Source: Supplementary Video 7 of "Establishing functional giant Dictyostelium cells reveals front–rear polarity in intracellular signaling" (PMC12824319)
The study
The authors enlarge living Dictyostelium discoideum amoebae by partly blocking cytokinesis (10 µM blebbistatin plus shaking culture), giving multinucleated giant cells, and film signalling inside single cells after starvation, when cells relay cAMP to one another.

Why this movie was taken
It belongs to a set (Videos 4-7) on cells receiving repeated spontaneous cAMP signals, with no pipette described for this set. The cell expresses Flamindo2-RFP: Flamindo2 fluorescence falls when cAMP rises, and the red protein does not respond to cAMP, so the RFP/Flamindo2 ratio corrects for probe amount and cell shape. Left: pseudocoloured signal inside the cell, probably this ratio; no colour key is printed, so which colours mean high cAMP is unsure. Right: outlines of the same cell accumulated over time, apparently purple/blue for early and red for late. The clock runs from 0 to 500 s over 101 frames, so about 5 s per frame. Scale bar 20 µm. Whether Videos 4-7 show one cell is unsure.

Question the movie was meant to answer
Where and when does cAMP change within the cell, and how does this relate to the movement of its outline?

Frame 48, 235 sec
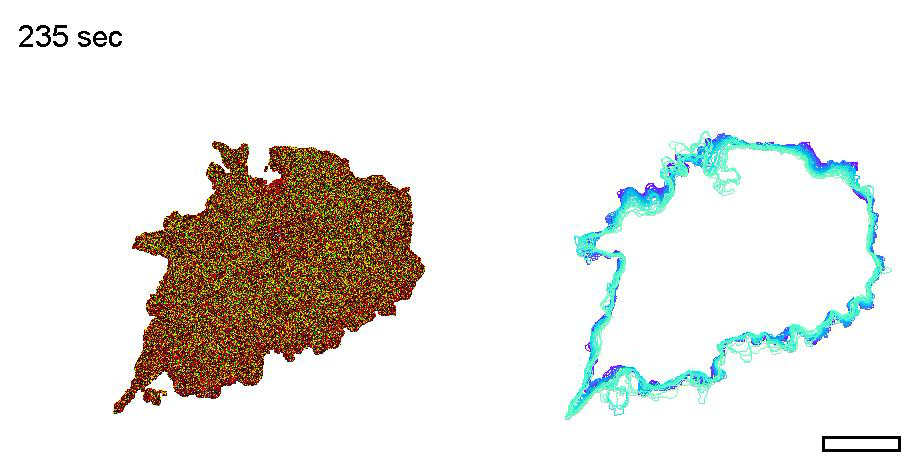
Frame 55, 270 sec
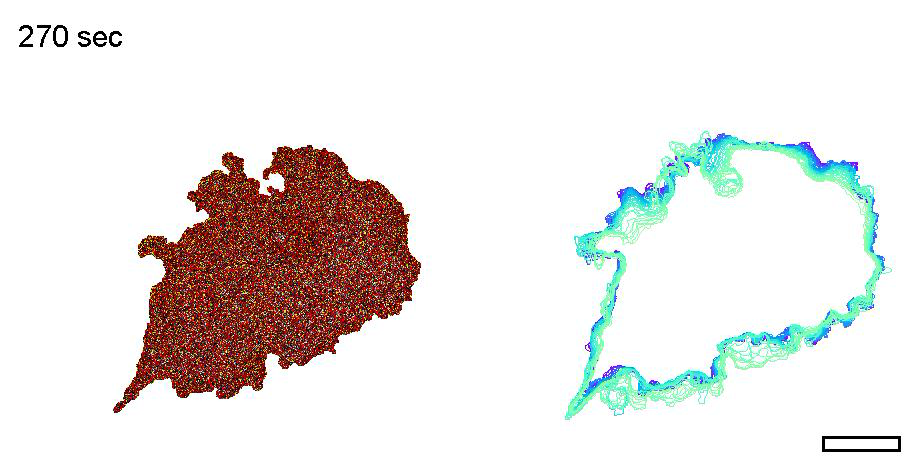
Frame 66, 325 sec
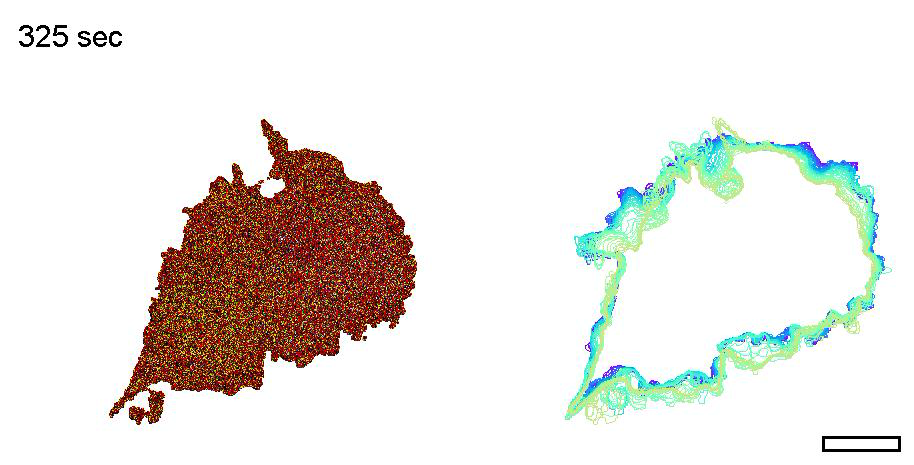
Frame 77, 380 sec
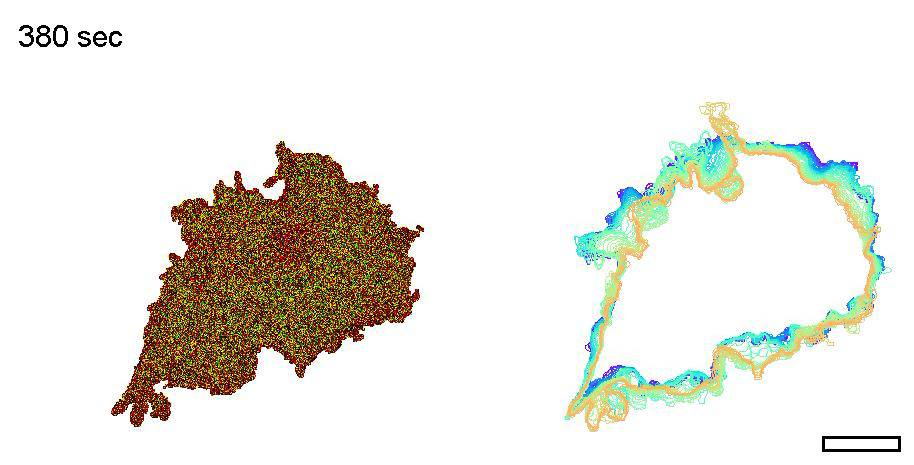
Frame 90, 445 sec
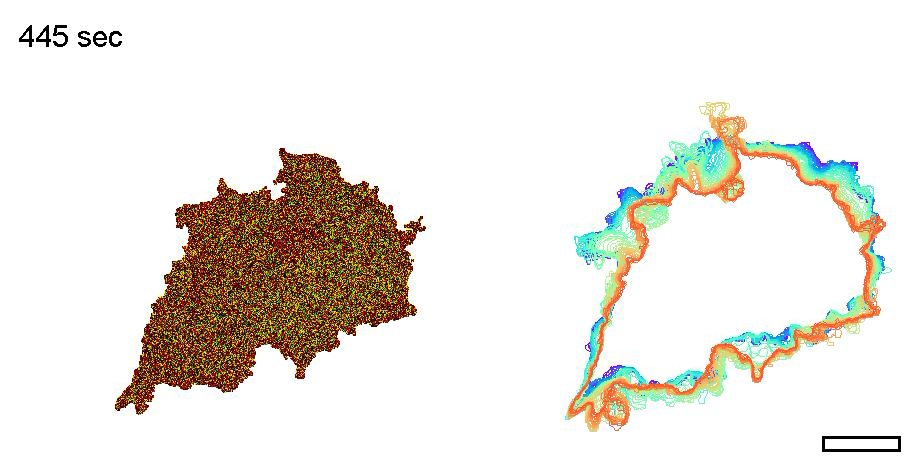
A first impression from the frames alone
An internal recovery gradient lasts tens of seconds in what should be one shared cytoplasm. Seen: at about 325 s the left and lower cytoplasm has recovered substantially while the right is still near its peak, and the right reaches halfway about 20 s later. Established: a long-wavelength gradient relaxes in about L²/(π²D). For a cell about 70 µm long this is under 2 s at D = 300 µm²/s and about 100 s at 5 µm²/s, within the range of reported cAMP diffusion rates. Inference: either effective cAMP diffusion is slow here (buffering by PKA or the probe, organelle obstruction), or synthesis and breakdown stay regionally different and keep rebuilding the gradient. Normal-sized cells are too small to show this clearly.

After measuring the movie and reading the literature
CAMP fades across a giant amoeba in order
In one giant Dictyostelium cell the internal cAMP signal faded on the left about 10-20 seconds before it faded on the right, and later on the right in all four pulses measured, but the source paper already maps this and already suggests slow effective cAMP diffusion as a reason.

What could not be tested comes first: these files hold no measured diffusion rate, no calibrated ratio, no continuity test and no record of external cAMP. The pattern below is seen; its cause is not shown.

When cAMP falls in this giant amoeba, the lower-left cytoplasm recovers first and the right follows. Fitted half-times run from about 321 to 332 s, later toward the right, just beyond what shuffling the tiles gives. A second colour scale gives 326-348 s on nearly the same axis. The end-to-end difference peaks at 325 s at 0.44 of the pulse amplitude and stays above 0.2 for about 30 s. The observation holds, with 20 s the upper end of the lag. A smaller difference already exists on the plateau, and the right peaks higher, so decay enlarges a gradient and does not create all of it.

The order recurs in 4 of 4 pulses measured (Videos 4-7), but all belong to one cell. Video 3, another cell, decays in order by eye. Rise and decay follow clearly different axes in three of the four pulses and less so in Video 4, which argues against fixed shading. Profiles are mainly graded in three pulses; Video 7's is too patchy to exclude a partition.

Does this mean slow diffusion? A simple model with a 15 s shift in shut-off gives a difference like the one seen at 60 µm²/s, but too short a lag. Fast clearance can do it at 136-300; 780 does not reach it. The flattening time of 20-35 s would cap diffusion near 15-38 µm²/s only if clearance were uniform and the colour scale linear; neither is known. The first reader's two alternatives, slow diffusion or regional enzymes, therefore both stand. I favour both together at about 60%.

None of this is new to the paper. Supplementary Fig. 11d maps this very decay and draws its gradient. The Introduction gives fast diffusion as the expectation, Results give apparent D near 60, and the Discussion attributes the slowness to buffering or compartmentalization. The paper's tables list decay lags of 11-19 s in three ratio-probe cells but only 1-8 s in three others, so long lags are not general. Slow cAMP diffusion is known elsewhere: 32 µm²/s in heart cells, blamed on tortuosity, and slow movement with PKA binding in HEK cells and myocytes.

I score it as real, already in the source paper, and of low added interest.

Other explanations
1. Regional synthesis and clearance alone with fast diffusion (D 136-300): about 30%. For: the model reaches 0.26-0.57; the paper describes rear-first clearance and rear ACA. Against: it needs clearance of about 0.3-0.6 per s in that model. Untested.
2. Probe or display saturation on the right as the whole cause: about 5%. For: the right peaks higher (blue 54 against 40). Against: the lag survives fitting each tile's own excursion, and the authors' fits of the ratio images give the same map.
3. Cytoplasm not continuous: about 3%. Against: one outline persists through four movies. Profiles are mainly graded in 3 of 4 pulses, although Video 6 has one adjacent step of 0.21 out of a 0.61 difference; Video 7's profile is broken up by red patches and cannot decide. Continuity was not tested.
4. Drift, focus or bleaching: about 2%. Against: the change is timed to the pulse and recurs in 4 of 4. For: slow offsets of about 0.1 exist at the start and end of Video 7.
5. Timing of the external cAMP wave: a form of rival 1; not excluded and not measured.

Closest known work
Nearest: PMC12824319 (source, opened): same cell, same pulse, same map and much the same explanation. Left as new: only a conditional reading of the decay as a bound on D, which the paper does not give.
PMC4872880 (opened at passages): imposed cAMP gradients in rat cardiac myocytes, D = 32 µm²/s after accounting for PDE, attributed to tortuosity and not buffering. Same idea, better controlled; different cell, and steady rather than transient.
PMC4726171 (opened at passages): cytosolic cAMP moves much slower than free diffusion in HEK cells and myocytes, with PKA interactions contributing. Same idea; different cells and method.
Openings only, not opened: PMC8436057, PMC4943723, PMC2908681 (buffering, impeded diffusion or PDE barriers), PMC5445419 (rear ACA in Dictyostelium).

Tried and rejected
A green-threshold decay map was dropped: not monotonic, and its direction disagreed. A sharp boundary was searched for in 5 µm profiles; none recurs at one place in Videos 4-6, and Video 7 is uninformative. Fixed shading as the sole cause is unlikely because rise and decay axes differ widely in 3 of 4 pulses; Video 4 is weaker on this. The one-dimensional model is illustrative, not a fit, and under-predicts the lag at D = 60. Positive control: Video 4, where the gradient is obvious by eye, is detected. Negative control: the difference is within 0.06 just before the Video 7 decay-free rise (220-245 s), but about 0.1 at the movie's ends. The first script failed to import a library.

